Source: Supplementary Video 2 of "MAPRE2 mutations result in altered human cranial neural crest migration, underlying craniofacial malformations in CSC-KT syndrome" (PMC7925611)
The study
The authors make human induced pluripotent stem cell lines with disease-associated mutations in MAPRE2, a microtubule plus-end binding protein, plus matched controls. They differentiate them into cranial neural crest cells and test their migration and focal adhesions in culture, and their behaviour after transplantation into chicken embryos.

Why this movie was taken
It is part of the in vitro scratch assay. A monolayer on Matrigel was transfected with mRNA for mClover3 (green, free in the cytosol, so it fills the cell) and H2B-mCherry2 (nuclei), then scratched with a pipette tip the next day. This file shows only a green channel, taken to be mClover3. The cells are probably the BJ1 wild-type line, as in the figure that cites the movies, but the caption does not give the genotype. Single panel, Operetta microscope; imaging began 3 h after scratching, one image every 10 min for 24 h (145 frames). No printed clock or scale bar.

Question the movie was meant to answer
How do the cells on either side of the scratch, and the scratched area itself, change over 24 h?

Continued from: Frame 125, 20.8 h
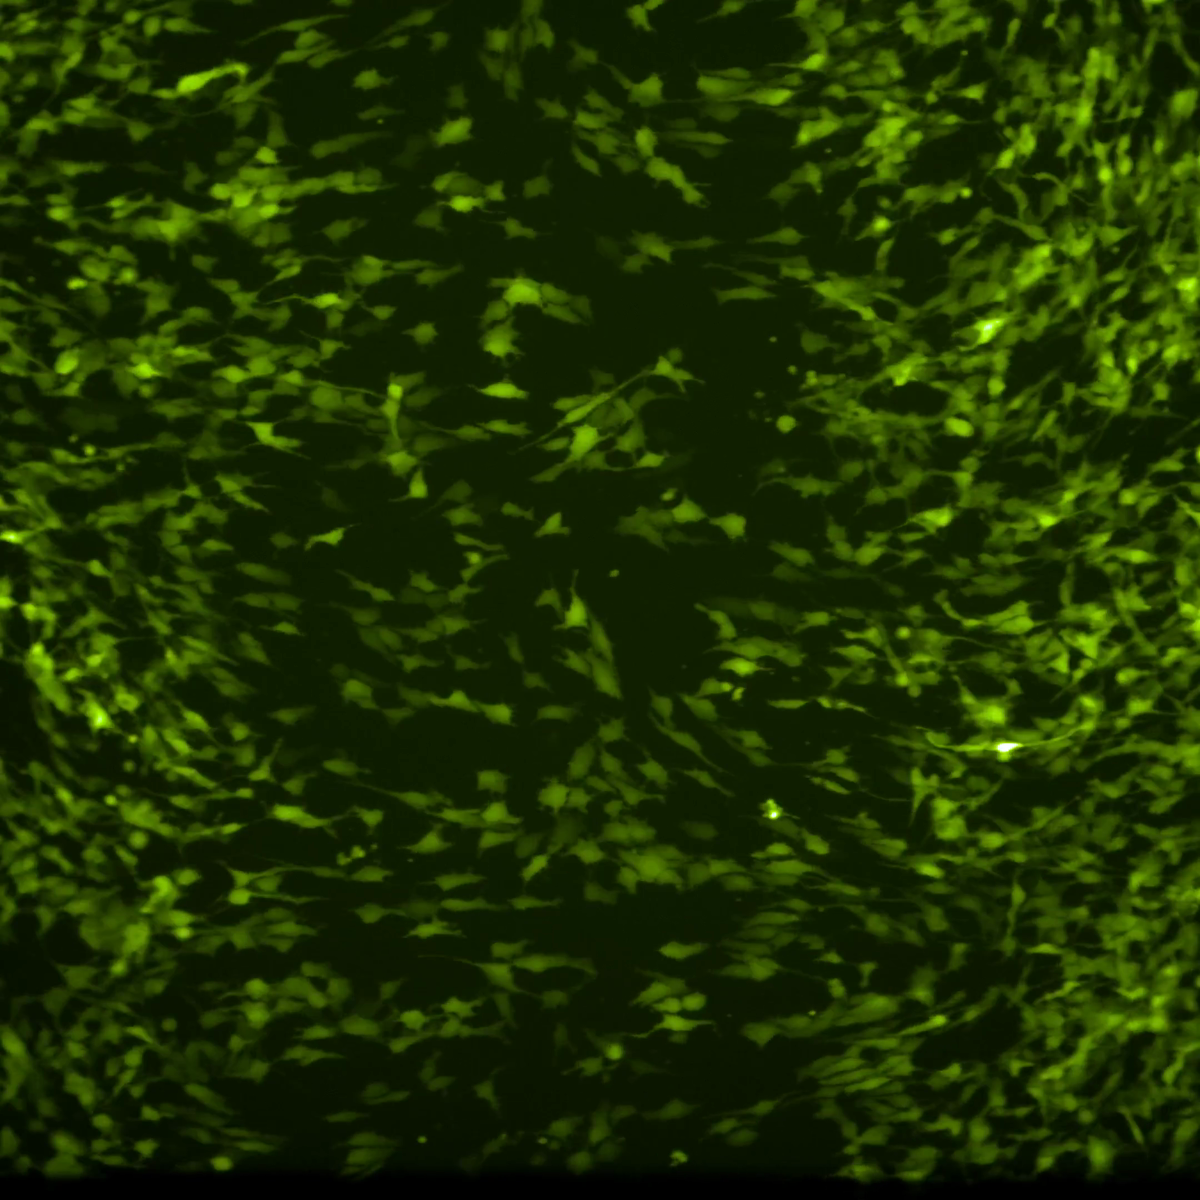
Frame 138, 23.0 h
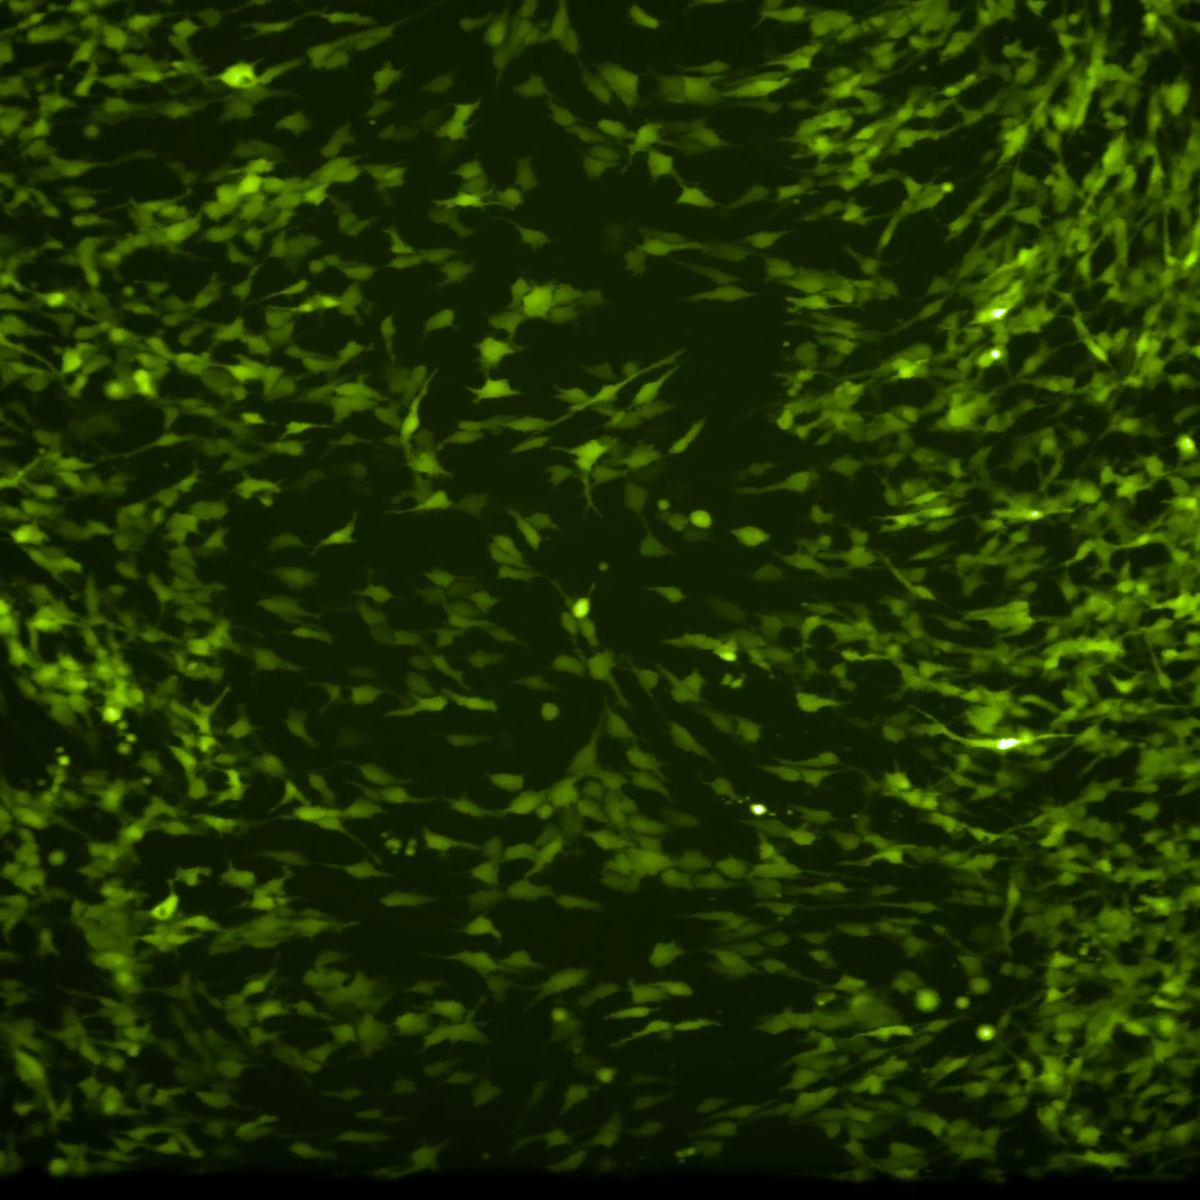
The neural crest cells still fill the gap by rearranging and dividing, with little net gain at the packed fronts. The former fan-like cluster spreads further into spindles and star-shaped cells, confirming that its compaction was reversible. The lower bridge persists, but upper and middle pockets hold no labelled cells: those that are visible occupy the wound as a loose network rather than a sheet.

Division continues on the left. A front cell rounds by 22.3 h, is a doublet at 22.7 h and gives way to spread cells by 23.0 h. Higher in the gap, another rounds by 21.3 h, stays round to 22.0 h and is two spreading daughters at 22.2 h, so this mitosis stops crawling for nearly an hour. By 23.0 h, a central spindle has contracted into a bright body still tethered by thin processes, probably retraction fibres, and two nearby cells are round; all may be entering mitosis.

Ahead of the lower right front, a lobed cell condenses into a bright body with fragments, favouring apoptosis. Small round bodies accumulate in the lower left layer, suggesting more death. One very bright body appears there at 21.1 h, shifts and is gone by 22.3 h, probably a loose, detached cell.

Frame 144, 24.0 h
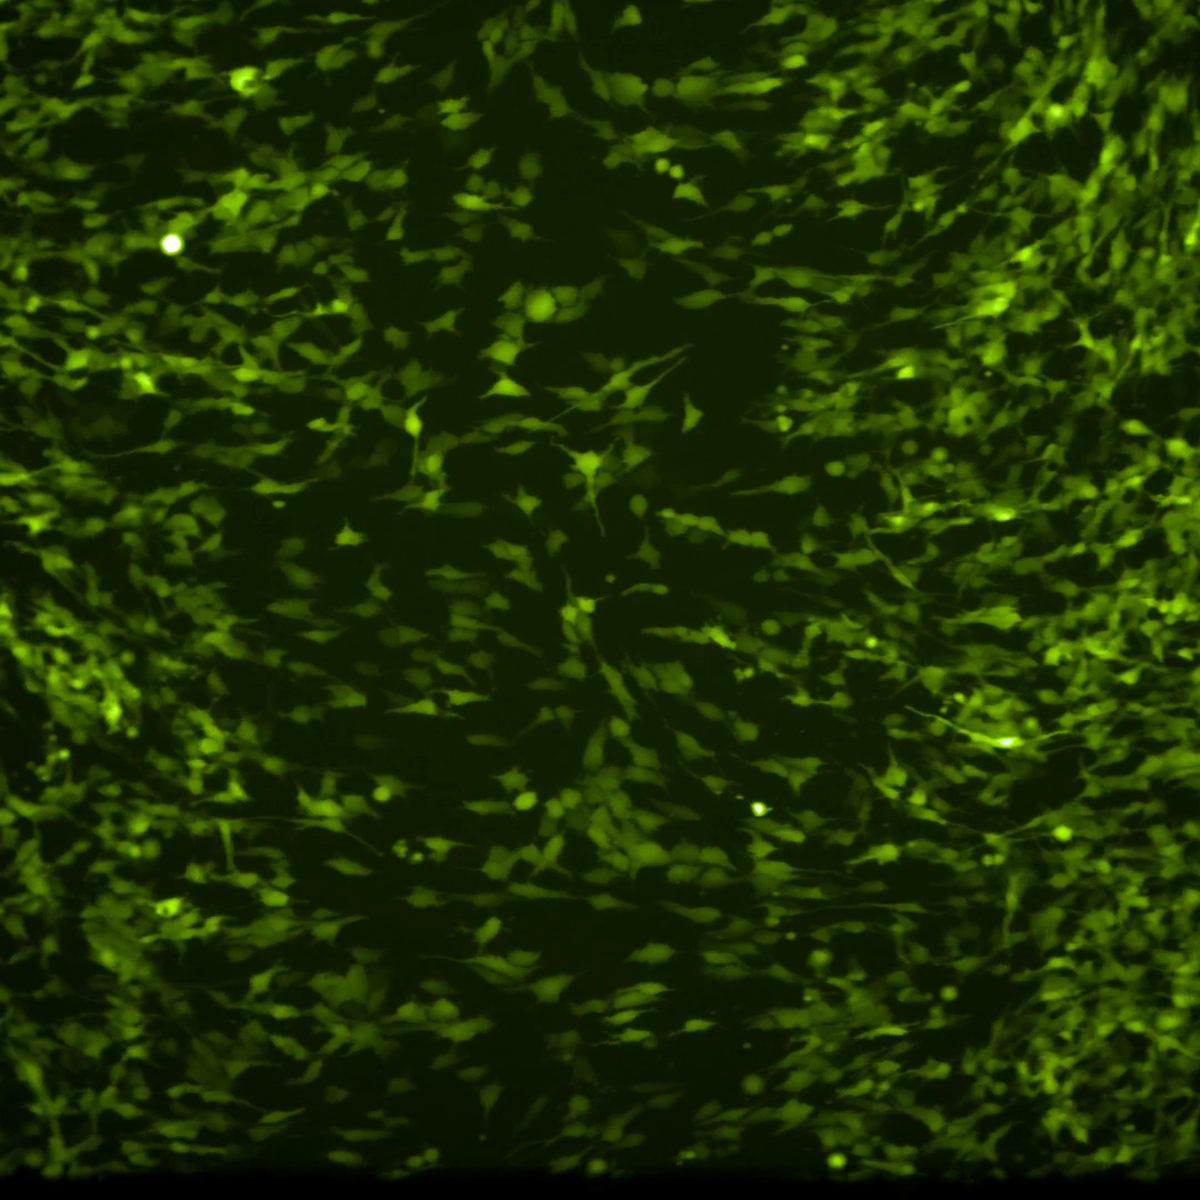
The neural crest cells end the recording still dividing and motile, with the wound populated by a loose network of labelled cells. The contracted central cell confirms the mitosis reading: it splits by about 23.3 h into two daughters that are starting to flatten by 23.5 h, so its thin tethers were probably retraction fibres, which in other cells guide the spindle and preserve a memory of interphase shape (PMC7614879). The two round neighbours also divide, one a doublet by 23.2 h and the other by 23.3 h. Their daughters flatten into a touching row across the wound by 23.5 h, so division itself can extend a chain. An upper-gap cell rounds by 23.7 h and is a doublet at 24.0 h.

Death continues: the condensed body ahead of the lower right front persists, while round bodies nearby vanish by 23.2 h, probably floating cells.

The lower bridge remains, but the pocket beside the upper right front still holds no labelled cells. Over 24 h, crawling, division and reversible contacts together produced a loose mesenchymal network. Without a matched control, this movie cannot show MAPRE2's contribution.

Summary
Human cranial neural crest cells filled the scratch as a loose mesenchymal population, combining crawling with division. Crawling probably relies on actin-driven protrusion and adhesion turnover, which this movie does not image. At 0 h the gap was nearly empty of labelled cells. Both margins soon advanced, and by 5 h many edge cells had left as separate explorers. Contacts then redirected them: some pairs parted, others stayed clustered for hours. Cells from the two sides first touched midway down the wound at about 8.9 h, and a lower chain crossed it at about 9.7 h, loosened by 11.9 h and re-formed by 16.1 h. Division was visible at the margins and in the layers from the first hour and inside the gap from about 8.6 h. Cells rounded for roughly 20–60 min, formed doublets and re-spread. Some cells fragmented, probably by apoptosis, partly offsetting this gain. Labelled cells covered about 18% of the original gap at 12 h and about 36% at 24 h. In the second 12 h the packed right front moved only about a third as far as in the first, so the later gain came mostly from cells scattering and dividing ahead of it.

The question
The movie answers this clearly for overall behaviour and only partly for mechanism. The cells at the edges loosen into leaders, streams and explorers (0.0 and 5.0 h), populate the middle (11.9 h), bridge the lower wound (17.6 h) and occupy most of the scratch as a network with pockets lacking labelled cells (24.0 h). The wound therefore fills by scattering and local division more than by two sheets meeting. The study's nuclear movie shows the same field: nuclei in the gap rise almost steadily, from about 30 at its edges to about 245 at 12 h and 440 at 24 h, while those in the whole field rise from about 700 to 1,190. Division thus roughly replaces the cells that leave the layers, though cells crossing the field's borders and fading label make these estimates rough. The transmitted-light movie of this field shows cell-like texture in parts of the unlabelled pockets, so some are probably occupied and true closure is greater. Without tracking, the exact shares of migration and division are unknown. One field of unstated genotype, without a control, says nothing about MAPRE2.

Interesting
First, the lower wound, where many edge cells pointed across the gap at 0 h, was the first to be crossed by a chain reaching the right-hand stream, although the gap was narrowest at mid-height, not there. Early alignment may favour persistent invasion, but local density or Matrigel could explain it (low to moderate confidence). Tracking edge cells across many wounds would test whether initial orientation predicts displacement.

Second, cell contacts ended in separation, following or hours of clustering (high confidence in the variety, low in its cause). In *Xenopus*, N-cadherin contacts suppress protrusion and favour the free edge (PMC2913244), while C3a co-attraction counters dispersal (PMC3272547); the two may compete here. Blocking N-cadherin or C3aR while scoring collisions would test this.

Third, a very bright cell deep in the right layer stays at almost the same place from 0 to 24 h while its neighbours rearrange, and from about 4 h it extends long thin processes, becoming strongly bipolar. It may be a differentiating or strongly anchored cell (moderate confidence that it is one cell, low in its identity). Staining for SOX10, neuronal markers and paxillin would distinguish these.

